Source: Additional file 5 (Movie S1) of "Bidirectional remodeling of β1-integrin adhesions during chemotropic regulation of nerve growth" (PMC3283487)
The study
The authors culture spinal neurons from one-day-old Xenopus laevis embryos and test how two extracellular factors, the neurotrophin BDNF and the inhibitory factor MAG, affect substrate adhesions, the adhesion receptor β1-integrin and axon extension at the growth cone, the tip of the axon.

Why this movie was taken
To watch a living growth cone before and after BDNF. One neuron plated on laminin expresses GFP-paxillin (RNA injected at the four-cell stage); paxillin is a cytoplasmic component of growth cone adhesions. Single panel, greyscale: brighter means more GFP-paxillin signal. TIRF microscopy shows only the ventral membrane contacting the substrate. One image per minute; the printed clock (min:s) runs from -04:00 to 18:00. BDNF is bath-applied uniformly at 00:00 and labelled "+BDNF" (caption says 50 μg/mL, methods say 50 ng/mL). Scale bar 5 μm. The first frame is black apart from clock and bar.

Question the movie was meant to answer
Do the size and shape of the growth cone, and the distribution of GFP-paxillin in it, differ before and after BDNF, and if so when and where?

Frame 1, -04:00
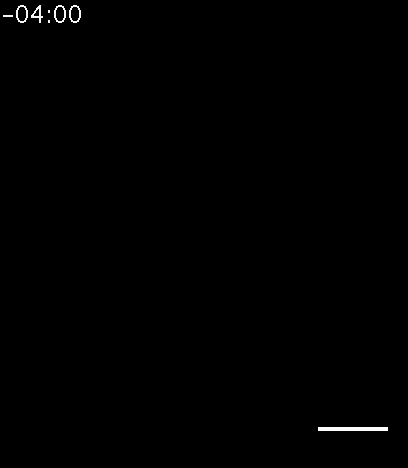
The system is the growth cone of a Xenopus spinal neuron, the motile tip that pulls an axon forward across laminin. Integrins in its ventral membrane, including those containing β1, bind laminin. Inside the cell they gather scaffold proteins such as paxillin into small point contacts, which couple to actin filaments flowing rearward. From other work, this coupling works like a clutch: it lets actin polymerisation push the edge outward and lets the axon advance, provided that adhesions keep assembling near the front and disassembling behind it. GFP-paxillin, seen by TIRF, therefore reports both where the membrane lies close to the substrate and where adhesions concentrate, though unclustered paxillin in the cytoplasm near that membrane will also contribute.

BDNF probably acts here through TrkB or p75 receptors, whose signals can reach Rho-family GTPases, Src and FAK kinases, and integrin traffic. Because it will be added uniformly, it gives no external direction, so any asymmetry in the response would have to come from the growth cone itself.

The growth cone's present state cannot be read: even brightened, this frame holds no cellular signal. That is a blank recording, not evidence for absent adhesions, so the untreated baseline must come from the remaining minutes before 00:00.

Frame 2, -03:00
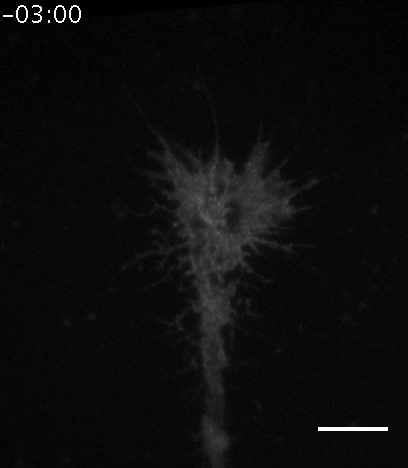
Before BDNF, the growth cone is already spread and attached to laminin, with a lamellar body about 8 to 9 μm wide on an axon under 2 μm across. Its appearance is the recording starting, not a response. Filopodia reach roughly 5 μm or more ahead of the front, where actin bundles probably probe the substrate.

GFP-paxillin is mostly even across the ventral membrane, with only a few faint puncta near the front and at filopodial bases, so few adhesions stand out from the diffuse pool. The strongest signal is a curved ridge in the central region, which could be clustered paxillin or simply closely apposed membrane. Beside it, a dim patch probably marks membrane arched off the laminin, or an organelle excluding cytoplasm.

Thin, branched processes flank the neck and axon shaft. They may be retraction fibres, still attached where the growth cone narrowed into axon, or lateral filopodia; their movement should help distinguish these.

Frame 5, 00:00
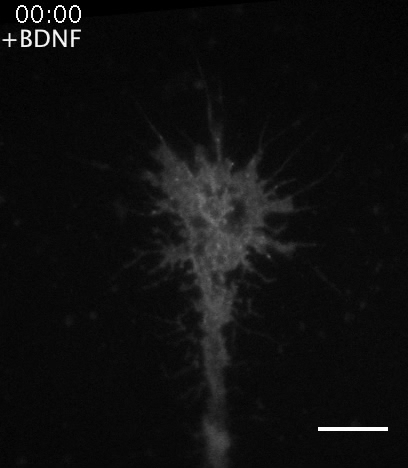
Even without BDNF, the growth cone is remodelling its edge without moving forward. The lamella on one flank withdraws by about 2 μm, mostly within the first minute, leaving finger-like processes where it had been continuous. Meanwhile the opposite front corner stays spread and fills in slightly. Local veil collapse and regrowth of this kind probably reflect actin assembly competing with rearward flow where few adhesions hold the edge. By 00:00, small veils have widened around some lateral processes, and long filopodia have come and gone within minutes.

GFP-paxillin remains largely diffuse. A few small puncta are sharper at 00:00, near the front and along lateral processes, suggesting sparse, short-lived point contacts, though slightly better focus could contribute. The central ridge and dim patch persist, so they are stable features. Many of the branched processes beside the axon also barely move, favouring retraction fibres.

BDNF is only now being added, so these changes belong to the baseline against which any response must be judged.

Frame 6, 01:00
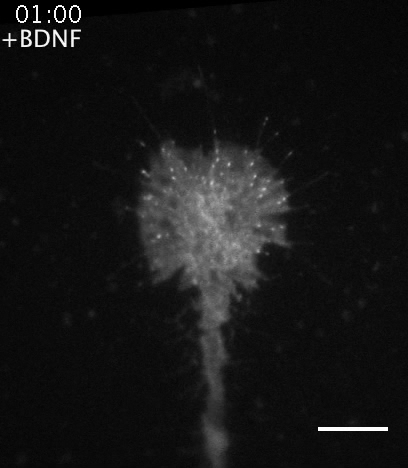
Within a minute of BDNF, the growth cone spreads sharply and gathers paxillin into many adhesions. Continuous lamella now fills the gaps between the finger-like processes on both flanks, taking the mid-body from roughly 6 to 10 μm across and the footprint from about 57 to 85 μm². The central front gains under 1 μm and one front corner somewhat more. Actin polymerisation, probably driven by Rac or Cdc42, would extend veils between filopodia already in place. This speed points to signalling acting on existing proteins rather than new gene expression.

About two dozen bright GFP-paxillin puncta, and more faint ones, appear near the front and side margins, some in radial rows or along filopodia, but few near the neck. They are probably point contacts assembling along actin bundles, resisting rearward flow and stabilising the new lamella. In other work BDNF locally stimulates FAK, which drives point-contact turnover (PMC10376711).

Diffuse signal also rises and the dim patch partly fills, but the axon and even cell-free specks brighten by about 40-60%, so neither change can be read as paxillin recruitment or closer membrane contact. A general gain would not make discrete puncta or cover bare laminin.

The timing fits BDNF, though disturbance from adding the solution cannot be excluded here.

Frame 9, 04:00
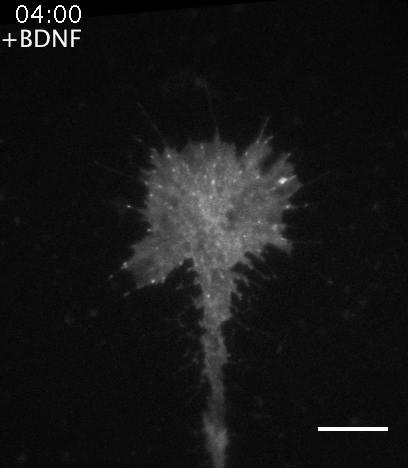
The growth cone holds its expanded form but redistributes lamella around its edge instead of advancing. One rear flank pushes out a lobe by nearly 2 μm, mostly after 02:00, while lamella beside the neck on the opposite flank withdraws into finger-like processes. A cleft also opens at a front corner after 03:00. Under uniform BDNF, these differences probably reflect local balances of actin assembly, contractility and adhesion.

Along the new lobe, paxillin puncta mark filopodia at 03:00 and hardly move as veil reaches them by 04:00. That order suggests point contacts anchor filopodia first, giving the veil footholds. One contact near the far front corner, faint at 01:00, brightens almost threefold in place by 04:00 as the edge moves past it, while others dim within a minute, so adhesions are turning over selectively.

Sustained clustering argues against a momentary addition artefact. The dim patch deepens again by 03:00, then shrinks; membrane–substrate spacing there may fluctuate, but shifting focus and brightness could contribute.

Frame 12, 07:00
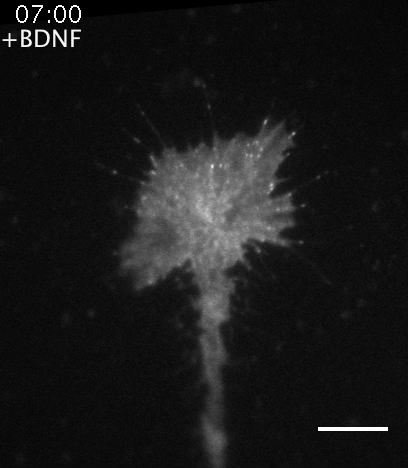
The growth cone shifts its protrusion toward one front corner while keeping its overall spread. The cleft there closes by 05:00, then the corner lamella surges about 2 μm by 06:00, following the line of filopodia that already carried paxillin. The rest of the front and the neck barely move, so the growth cone is changing shape rather than advancing.

A cluster of GFP-paxillin puncta appears 1–2 μm behind the new edge by 06:00, and several puncta hold position through 07:00. These are probably point contacts that assembled as lamella covered fresh laminin, then gripped actin flow. On the adjacent flank, the bright contact still present at 05:00 is gone by 06:00, and the edge there has withdrawn about 1.5 μm; adhesion loss could permit or follow retraction.

Several long filopodia now persist and carry puncta along their shafts, suggesting firmer anchorage than at baseline. The rear lobe stays broad but loses sharp puncta. Its blurred margin suggests weaker contact, though the axon blurs too, so focus may contribute.

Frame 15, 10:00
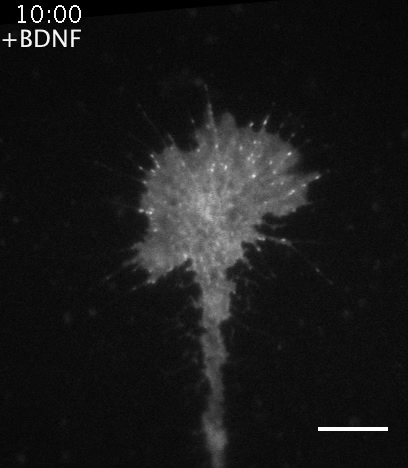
The growth cone now moves its protrusion into a broad front and side fan and gives up lamella at the rear, polarising under uniform BDNF. A narrow veil shoots about 1.5 μm forward beside the long central filopodium by 09:00, and by 10:00 lamella has filled the space between it and the front corner. The adjoining flank also fills its cleft and extends along paxillin-bearing radial ribs. Over the last minute, lamella behind that fan withdraws by about 2 μm, and the rear lobe shrinks into fingers. The neck stays put, so the axon has not yet advanced.

Several GFP-paxillin contacts hold position while the edge passes them in either direction: one filopodial contact at the front persists from 07:00, and another on the opposite flank stays as lamella retreats around it. Adhesion therefore does not by itself dictate protrusion; local actin assembly and contractility probably decide that.

New puncta line the fan, though sharper focus from 09:00 exaggerates their number. The rear lobe sharpens too, so its earlier blur was probably partly focus.

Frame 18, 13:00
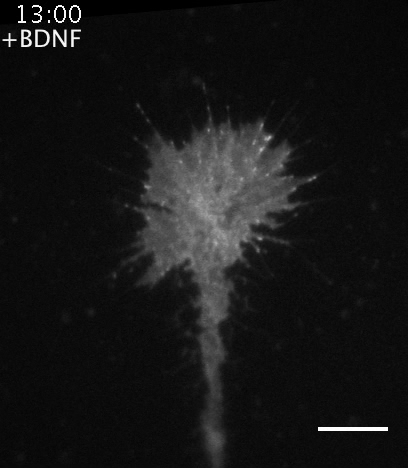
The growth cone now breaks up its front-side fan and redistributes protrusion along filopodia, so the polarity I described at 10:00 was transient. The narrow front veil falls back by about 1 μm by 11:00, and by 12:00 the smooth fan margin is serrated, leaving lamella as ribs pointing along filopodia. Probably actin assembly between bundles falls behind rearward flow and contraction. By 13:00 the front has regained about half of its loss, and the opposite front corner has extended roughly 1 μm along its filopodium. The growth cone stays far wider than before BDNF, and the neck holds still.

GFP-paxillin adhesions remodel selectively. Many fan puncta are lost even in the sharper 12:00 frame, so blur at 11:00 cannot explain it all. The front filopodial contact that held from 07:00 to 11:00 is lost at 12:00, as a row of new contacts lights up beside it and brightens by 13:00. An edge contact flares at 12:00 and falls to about a quarter of that a minute later, while a filopodial contact beside the fan persists, though dimmer. On the other flank, a contact fades as a cleft opens there, deepening to nearly 2 μm. Losing grip may have let that lamella part, though retraction could equally have dismantled the contact.

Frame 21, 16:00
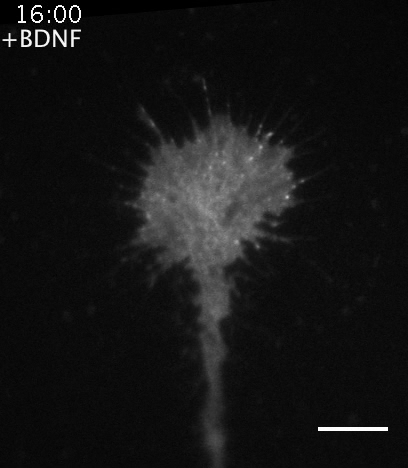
The growth cone refills some gaps between its lamellar ribs, then pulls back at one corner, so its edge cycles without advancing. By 14:00 lamella covers the front corner beside the bright paxillin cluster, and by 15:00 its margin is smoothly rounded. By 16:00 it has withdrawn about 1 μm, leaving the outer contacts exposed along filopodia. Those contacts stay nearly in place throughout, supporting the earlier view that adhesion alone does not fix the edge. They probably anchor actin bundles while veil between them reflects local assembly against contraction.

The deep cleft on the opposite flank persists to 15:00, then closes within a minute, so the earlier contact loss did not commit that flank to retraction. The rear lobe steadily shrinks into fingers, while the central front gains under 1 μm. Bright contacts also appear at the side margin by 16:00; fewer puncta elsewhere may partly reflect softer focus.

The growth cone remains about 11 μm wide and its neck still: what has lasted since BDNF was added is spreading with adhesion turnover, not axon advance.

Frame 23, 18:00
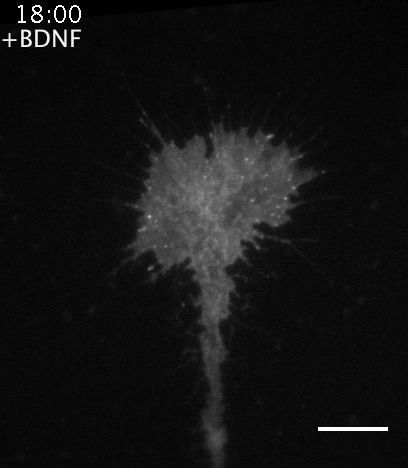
The growth cone gives up lamella at its central front while refilling a front corner and both sides, again exchanging territory rather than advancing. The central lobe withdraws over 1 μm by 17:00, and a cleft over 1 μm deep opens there by 18:00. Paxillin puncta along the adjacent filopodium fade over the same interval; weakened grip may have helped, but the order is unresolved. Meanwhile lamella returns between the fingers of the shrunken rear flank, regaining up to 2 μm by 17:00, so that retreat was reversible too.

At the corner, an exposed filopodial contact stays fixed as lamella returns to it by 17:00, then becomes a short streak by 18:00. Nearby, a pointed veil follows another paxillin-bearing filopodium. Both fit contacts serving as footholds for later protrusion. Small contacts line both side margins, but bright ones number only about half those at 01:00, in a similarly sharp frame.

At 18 minutes, the growth cone is still about 11 μm wide with a footprint near 90 μm², while its neck is stationary. Broad spreading has thus outlasted the strongest paxillin clustering. One growth cone without a vehicle control cannot establish that BDNF alone caused it.

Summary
The growth cone grips laminin through integrin-based point contacts containing paxillin. From other work, these couple to actin flow so that polymerisation can push the edge outward. Before BDNF (-03:00 to 00:00), this growth cone was already remodelling: one flank withdrew about 2 μm, leaving a mid-body about 6 μm wide, with mostly diffuse paxillin and few puncta, but its footprint stayed near 57 μm². By 01:00, lamella had filled between existing filopodia, widening it to about 10 μm and 85 μm², and about two dozen bright paxillin puncta, with fainter ones, marked the front and sides. This speed suggests signalling to existing proteins, perhaps through Rho-family GTPases or FAK, which BDNF activates locally in other work (PMC10376711). Protrusion then moved around the margin: a rear lobe by 04:00, a front corner by 06:00 and a front-side fan by 10:00, which broke up by 13:00. Clefts opened and closed through 18:00 while contacts turned over. The net forward gain since 00:00 was uneven: almost none at one front corner, 1-2 μm in the centre and 2 μm or more at the other corner. The neck stayed put, so the growth cone enlarged without visible axon consolidation behind it.

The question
Yes, both differ. After BDNF the growth cone is larger, with continuous lamella replacing finger-like flanks, and GFP-paxillin gathers into puncta near the front and side margins and along filopodia, rarely at the neck. The change appears between 00:00 and 01:00. Spreading lasts, with a footprint of 85-94 μm² through 18:00. Puncta vary: they are most prominent at 01:00-02:00, 05:00 and 10:00, fewer in the softer frames at 07:00-08:00 and 16:00, and at 18:00 only modestly above baseline. The overall brightening at 01:00 is not evidence of paxillin recruitment, because the axon and cell-free specks brighten too. The movie shows the before-after difference clearly but answers only partly whether BDNF caused it: this is one growth cone, with a short, already changing baseline, a blank first frame, shifting focus and brightness, and no vehicle control.

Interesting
1. Filopodial contacts often precede veil and stay fixed as the edge passes in either direction (03:00-04:00, 14:00-18:00). They may be reusable footholds that do not by themselves set edge position. I am fairly confident of the pattern, less of the cause. Test: image paxillin and actin every few seconds while locally inhibiting FAK/Src or Arp2/3.

2. Protrusion shifts around the margin although BDNF is uniform, while the neck stays still. Spreading and axon advance may be separate steps, the second perhaps needing microtubule entry. The shifts are clear; the mechanism is a guess. Test: record for longer with labelled microtubules and Rac/RhoA biosensors.

3. Spreading outlasts strong clustering: by 18:00 bright puncta are about half as many as at 01:00 in a similarly sharp frame, yet the footprint has not shrunk. Large contacts may help lamella to form while smaller ones suffice to keep it, or signalling may partly adapt. Confidence is moderate for the decline, since focus and bleaching could hide faint contacts, and low for the reason. Test: track contacts with focus lock beside a membrane marker and vehicle controls, then wash BDNF out or block FAK after spreading.

